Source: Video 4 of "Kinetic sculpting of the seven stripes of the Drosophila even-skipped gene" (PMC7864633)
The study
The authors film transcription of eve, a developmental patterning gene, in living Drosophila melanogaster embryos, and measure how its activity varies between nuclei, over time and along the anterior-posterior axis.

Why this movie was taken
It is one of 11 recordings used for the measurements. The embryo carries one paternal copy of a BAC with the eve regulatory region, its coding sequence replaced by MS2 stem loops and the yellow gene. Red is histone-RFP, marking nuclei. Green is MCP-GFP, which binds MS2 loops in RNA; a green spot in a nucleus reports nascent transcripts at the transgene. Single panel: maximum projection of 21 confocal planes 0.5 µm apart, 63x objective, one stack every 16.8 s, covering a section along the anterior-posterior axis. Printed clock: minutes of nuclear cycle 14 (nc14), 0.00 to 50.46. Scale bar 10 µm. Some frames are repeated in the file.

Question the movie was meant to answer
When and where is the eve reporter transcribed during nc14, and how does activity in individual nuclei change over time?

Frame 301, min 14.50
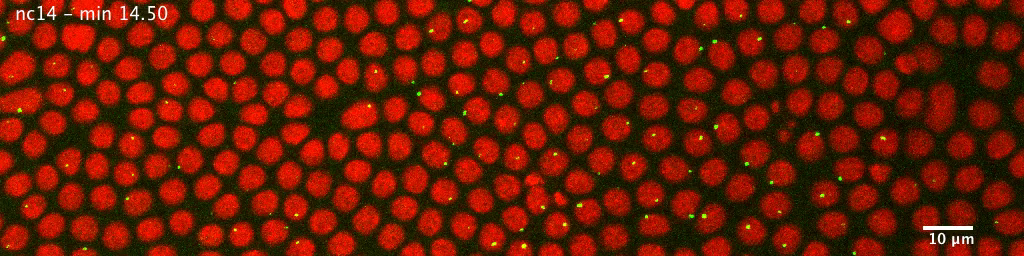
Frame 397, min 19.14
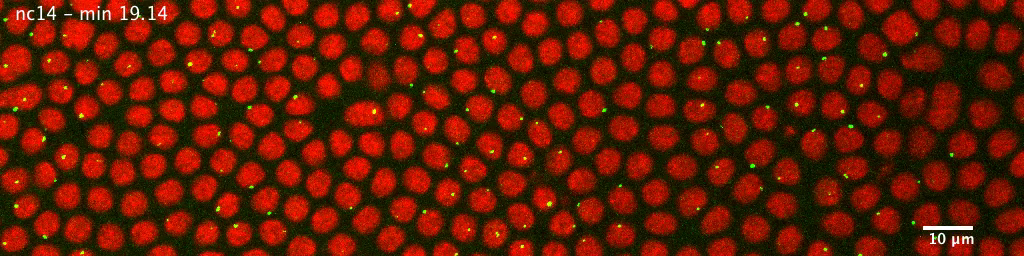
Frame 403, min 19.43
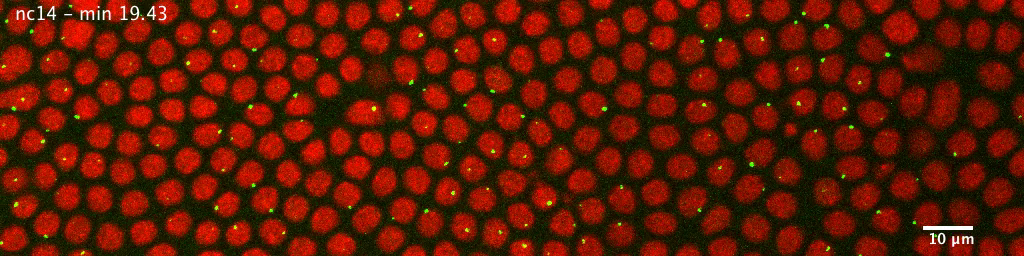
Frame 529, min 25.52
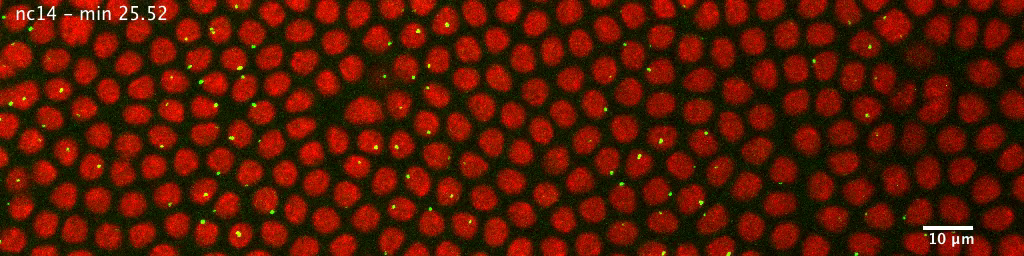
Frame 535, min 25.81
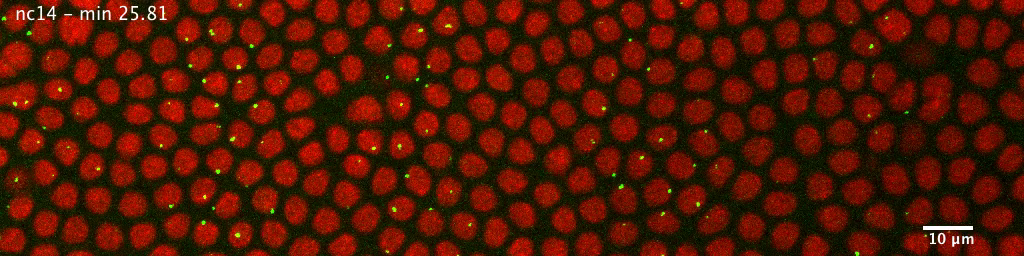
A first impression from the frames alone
Two oversized nuclei, each with two reporter spots, later resolve into two lobes or bodies, without mitosis. Seen: the wedge-shaped nucleus carries two spots at frame 209, and they brighten and dim out of step. From about frame 806 it looks like a bright lobe beside a dim one. By about frames 955-985 the bright part is a compact oval of ordinary size, with a faint body beside it. The oval nucleus above it shows two spots at frames 478-508. From about frame 597 it appears as a large round lobe plus a small, denser lobe, each with its own spot, and the small lobe ends as a thin bright sliver. Inference: either incompletely separated sisters are pulled apart during interphase, each taking one reporter copy, or each 'nucleus' was always two overlapping nuclei at different depths. The second reading would weaken the earlier claim of two copies bursting independently in one nucleus. The first would be an unusual late repair of failed separation.

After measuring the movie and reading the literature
Touching nuclei that later look like two
In this movie 3 of 7 oversized fly-embryo nuclei come apart late in the cycle into two bodies, and in the two at issue each body keeps one reporter spot, most simply because each was two nuclei in contact or overlapping, although for those two this was not seen directly.

What cannot be tested comes first: these are maximum projections without a membrane or envelope label, so whether two lobes ever shared one envelope is not decidable here.

Just after the thirteenth division, nuclei of the fly blastoderm should each carry one paternal eve reporter and so show one green spot. At the left edge two oversized nuclei show two. They measure 1.59 and 1.64 times the median area, among 7 of 250 objects above 1.4 times. Each later becomes two bodies with one spot each, with no mitotic figure. The histone valley between lobes deepens to 0.36 of the peak in the oval and 0.42 in the wedge by frame 991. The observation is confirmed, though the frame edge crops both.

Split sister chromatids are unlikely: 0 of 4649 active normal-size nucleus-frames had spots more than 2 µm apart, against 19 of 148 oversized ones. In the wedge both spots were on at 68 of 120 time points and one at 52, but the correlation of -0.21 is within chance. Independent bursting in one nucleus is therefore not shown.

Of the 7 oversized objects here, 3 resolve into two bodies, one only notches, two do not visibly part, and one was not followed. In EVE_D7 1 of 2 resolves, in EVE_D9 3 of 3; EVE_D2 and EVE_D4 have none. Of the 7 resolvers in all, 4 were seen as two bodies early. The clearest, at the far right, starts as two discs, reads as one outline at frames 301-421, and parts again. So a single outline does not prove a shared envelope, and contact or overlap is the simplest reading for the wedge and oval (65%).

Three facts pull against it. Wedge and oval were never caught as two discs; the wedge is a single, centrally bright body at frames 79-127. The object at (84,40) begins as two discs, merges, and does not visibly part. Others keep two spots in one body and may be truly fused. What draws pairs apart is untested; cell formation is only a guess from timing. A joined nucleus pulled in two remains possible but unlikely (8-10%).

The parts of the source paper I read do not mention these nuclei; several figures were not opened. Nearest known is fusion of neighbouring chromosome sets in maternal-haploid embryos, where merged outlines are also a segmentation problem. What is left is a modest caution: a few 'nuclei' in such movies hold two reporter copies. The original z-stacks would settle it.

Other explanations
1. Chromosome sets fused at mitosis 13 into one nucleus of about 4n that only lobes later: about 20%. For: the large figure at the left edge at f1-25; (895,26) and EVE_D7 (594,14) keep two spots in one body; (84,40) does not visibly part; (359,114) only notches. Against: wedge and oval end with near-complete gaps (0.42, 0.36).
2. A joined pair with a real shared envelope is pulled apart in interphase: about 10%. For: no measurable internal valley for 20-30 min. Against: far-right gives the same reading though it began as two discs.
3. Incompletely separated sisters, the first reader's version: about 3%. Against: the wedge body's sister seems to lie elsewhere at f31-37, an edge-limited tracing that is inference.
4. One normal nucleus with split sister chromatids: about 2%. Against: 0 of 4649 normal active nucleus-frames had spots >2 µm apart.

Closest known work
PMC5374399 (opened), nearest: in maternal-haploid embryos non-sister chromosome sets collide in metaphase or anaphase and give larger nuclei that persist (4.5% of nuclei per cycle; none among 1015 wild-type nuclei); no interphase fusions; merged nuclei at early cellular blastoderm treated as a segmentation error. Same: oversized multi-genome nuclei, and apparent merging. Different: no later separation reported in the passages read, and no reporter copy count. Left as new: only wild-type-background examples with one reporter spot per body.
PMC10153138 (opened): furrow loss puts two spindles in one compartment, with collisions and nuclear fallout; no re-separation in the passages read.
PMC13197460 (opened): heat, mitotic failures and nuclear loss; no re-separation in the passages read.

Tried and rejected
First wedge-spot tracker put both tracks on one spot (separation 0); its correlation of 0.59 is void and was replaced by guided tracking, whose guide positions were hand-set from a check detections. The first tracking script crashed. Fixed-line valleys for the wedge at f1-67 and top-right at f163 include neighbours or background and were not used; top-right (892,28) gave 0.88-1.0 at f37-121, so two early bodies are not shown there. Early frames in a check (f121) have no track, and the EVE_D7 early crops in a check may not follow the right nuclei. Red saturation is about 1% of pixels or less. Sister-chromatid splitting was tested and rejected.

